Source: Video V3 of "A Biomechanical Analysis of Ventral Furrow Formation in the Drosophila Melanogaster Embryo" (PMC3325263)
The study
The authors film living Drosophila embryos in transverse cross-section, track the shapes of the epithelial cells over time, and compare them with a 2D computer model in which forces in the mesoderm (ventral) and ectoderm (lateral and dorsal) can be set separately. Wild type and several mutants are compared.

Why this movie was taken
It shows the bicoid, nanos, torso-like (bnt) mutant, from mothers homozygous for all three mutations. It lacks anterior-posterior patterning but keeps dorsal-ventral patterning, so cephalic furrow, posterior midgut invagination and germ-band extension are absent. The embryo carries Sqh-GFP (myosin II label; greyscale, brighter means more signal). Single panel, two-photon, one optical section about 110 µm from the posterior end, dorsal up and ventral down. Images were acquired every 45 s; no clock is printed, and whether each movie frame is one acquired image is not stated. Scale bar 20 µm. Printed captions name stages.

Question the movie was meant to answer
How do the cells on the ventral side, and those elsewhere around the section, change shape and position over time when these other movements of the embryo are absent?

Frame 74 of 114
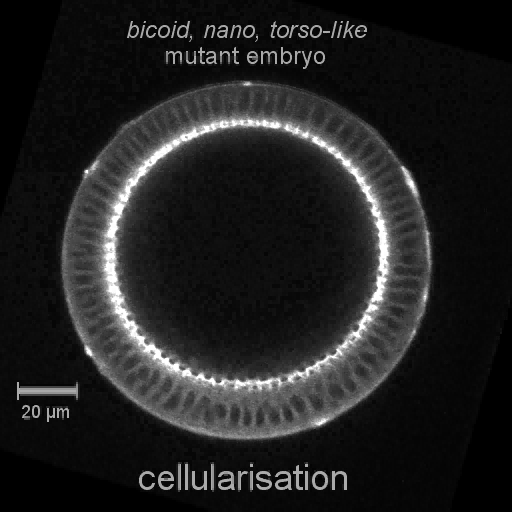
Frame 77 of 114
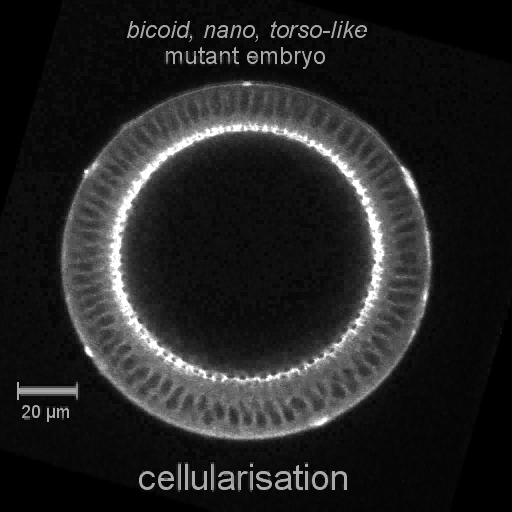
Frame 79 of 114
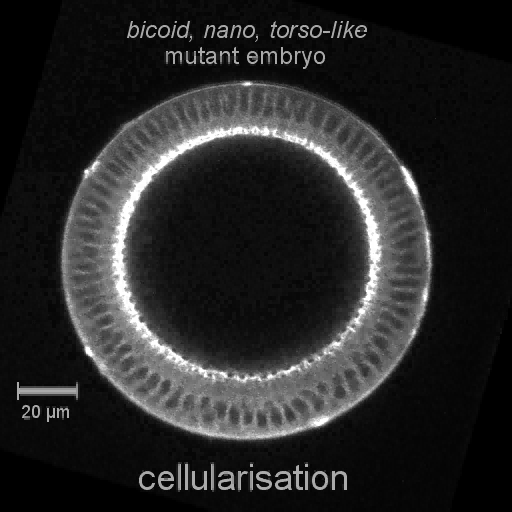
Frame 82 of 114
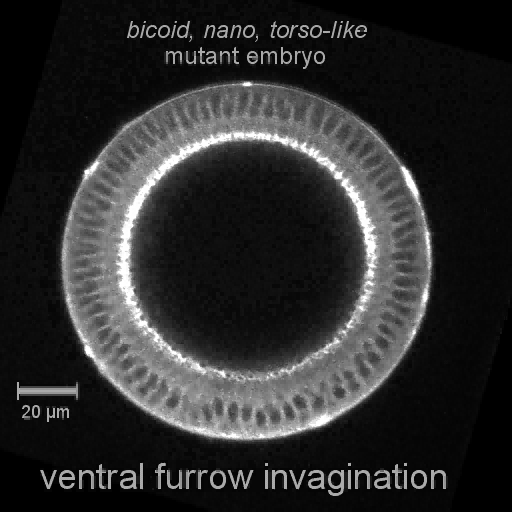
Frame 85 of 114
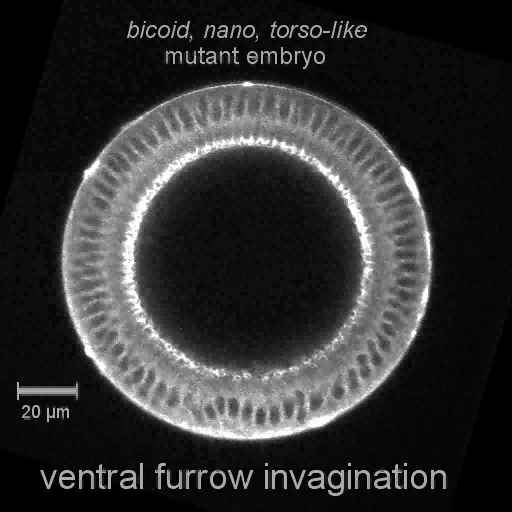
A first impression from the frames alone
Basal myosin is lost in a ventral, then dorsal, then lateral order, and cells grow tallest where it is lost. Seen: the basal Sqh-GFP line thins and breaks ventrally by frames 82-85. The dorsal line fades over about frames 88-100, while lateral bands stay beaded and visible longest. Lateral cells, which keep basal myosin, stay near 22-23 µm. Dorsal cells rise to about 29 µm as their line fades, and midline cells to about 32 µm after theirs breaks. Established: persistent mesodermal basal myosin slows lengthening and blocks invagination (PMC6276876). Inference: basal myosin could be a height brake patterned in three dorsal-ventral zones, not only a mesoderm switch. The notes mention the pieces but not this inverse relation.

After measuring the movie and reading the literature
Basal myosin loss does not map cell height
In this mutant fly embryo myosin leaves the cell bases first on the belly side, as in all four embryos filmed, but on the back and flanks it fades at about the same time while only the back cells grow on, so the movie does not support basal myosin as a patterned height brake.

Two tests come first because they limit everything else. Whether basal myosin restrains cell height cannot be tested in this recording, and there is one movie per genotype. The timing test that can be run came out against the patterned version of the idea.

As the fly embryo finishes forming cells, a ring of myosin sits at their bases. The first reader proposed that in the bnt mutant it disappears ventrally, then dorsally, then laterally, and that cells grow tall where it goes. I unwrapped each frame and traced the cell bases.

Ventral-first loss is real, in 4 of 4 movies. In bnt, dorsal cells end at 30 µm and flank cells at 23-27 µm.

Dorsal-before-lateral loss is not established in bnt: half-loss falls at frames 84-87 dorsally and 82-91 on the flanks. Dorsal signal does look lower late in raw brightness, but the cytoplasm beside it dims too, and the sector line-to-cytoplasm ratio at frame 100 is 1.98 dorsally and 1.98-2.01 on the flanks. The order appears in 1 of 4 movies, wild type, and is reversed in cta/t48.

Height does not follow loss from place to place. All 11 bnt ectodermal bins were lengthening before loss and all dropped by a quarter at frames 77-81; afterwards 7 of 7 dorsal-side bins sped up and 4 of 4 flank bins slowed. Loss time does not predict maximum height (rho -0.19). In wild type, 0 of 11 bins grew faster after loss.

Some measurements go the other way. The main dorsal acceleration in bnt follows the first quarter of loss, and its peak coincides with half-loss. In cta/t48, 10 of 11 bins grew slightly faster after loss, and in arm 6 of 11, though a second measure gives 6 and 3. Early basal pixels are partly saturated. A uniform, permissive release is therefore still possible; a three-zone brake is not supported.

The simplest reading, partly inferred, is that dorsal cells finish cellularisation later, starting shorter and stopping later, while leftover basal myosin declines all round. The source paper says ectoderm is still cellularising until its time zero, with epithelial area rising and yolk falling. Mesodermal loss is in the source, and loss in both tissues, faster in mesoderm, was later measured in PMC6276876.

What remains is a dorsal overshoot in one bnt embryo and dorsal-first loss in one wild-type embryo. Both need more animals and a membrane marker.

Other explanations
A. Basal myosin as a height brake patterned in three dorsal-ventral zones (about 8%). For: midline and dorsal cells end tallest in bnt; dorsal acceleration follows 75% loss; in mesoderm, raised basal myosin slows lengthening (PMC6276876); in cta/t48 one flank both loses signal slightly earlier and is taller. Against: overlapping dorsal and flank loss times, opposite growth after equal loss, wild type 0 of 11 bins, the other cta/t48 flank also loses early but is not taller.
A2. Uniform, permissive release by myosin loss, with other factors setting final height (about 20%). For: bnt dorsal 7 of 7 and cta/t48 10 of 11 bins faster after loss. Against: wild type 0 of 11, bnt flanks 0 of 4, measure-dependent in arm and cta/t48.
B. Apparent dorsal fading is partly optical or display-related (about 50% that it contributes; compatible with the best explanation). For: dorsal cytoplasm dims in parallel and the dorsal base is radially deepest. Against: cytoplasm may truly differ; no independent attenuation standard.
C. Reverse cause, stretched or deeper bases dilute the line (about 15%). For: lengthening precedes fading. Against: flank line fades without further lengthening.
D. Tissue flow through the plane or dorsal reshaping along the anterior-posterior axis adds height (about 30% contributing). For: dorsal cells widen in bnt (PMC4846315). Against: untestable in one plane.
E. Wild-type dorsal-first loss reflects posterior midgut fate (about 50% for that movie). For: the strip later invaginates. Against: arm also makes a posterior midgut but has no dorsal-first loss.

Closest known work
Nearest: PMC6276876 (opened by passages). Basal myosin falls about 5-fold in mesoderm and about 3-fold in ectoderm, faster in mesoderm; raising it in ventral cells slows lengthening and halts invagination. Same: ventral leads, ectoderm also loses it. Differs: no dorsal/lateral split or dorsal height test in the passages read.
PMC3325263 (opened; source): same movie; mesodermal basal loss and mean heights; no dorsal/lateral split found.
PMC4846315 (opened by passages): lateral cells move as a stiff cohort, dorsal cells widen, also in bnt; says dorsal shortening in its 2D model does not reflect real embryos. Differs: apical behaviour and mechanics, not basal myosin or measured height in what I read.
Left as possibly new: only the size of the dorsal height overshoot in one bnt embryo and the dorsal-first basal loss in one wild-type embryo.
PMC9081377, PMC11586522, PMC7054018 and PMC3774731 were seen as search results only.

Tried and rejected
A steepest-edge detector for the cell base failed dorsally after about frame 98 and ventrally after frame 93, and was replaced by a path tracker. Path-tracker ventral heights after about frame 88 were not used. Raw brightness alone was rejected because of saturation and changing display contrast; net, nuclear-normalised, line/cytoplasm and integrated measures were compared. My first wording, that dorsal cells accelerate before most visible loss, was withdrawn: they lengthen before it, but the main acceleration follows the 75% point. Nuclear spacing was too coarse to test dorsal widening. DV orientation in other movies was not corrected; cta/t48 looks rotated by about 30-35 degrees, so its sector labels are approximate.

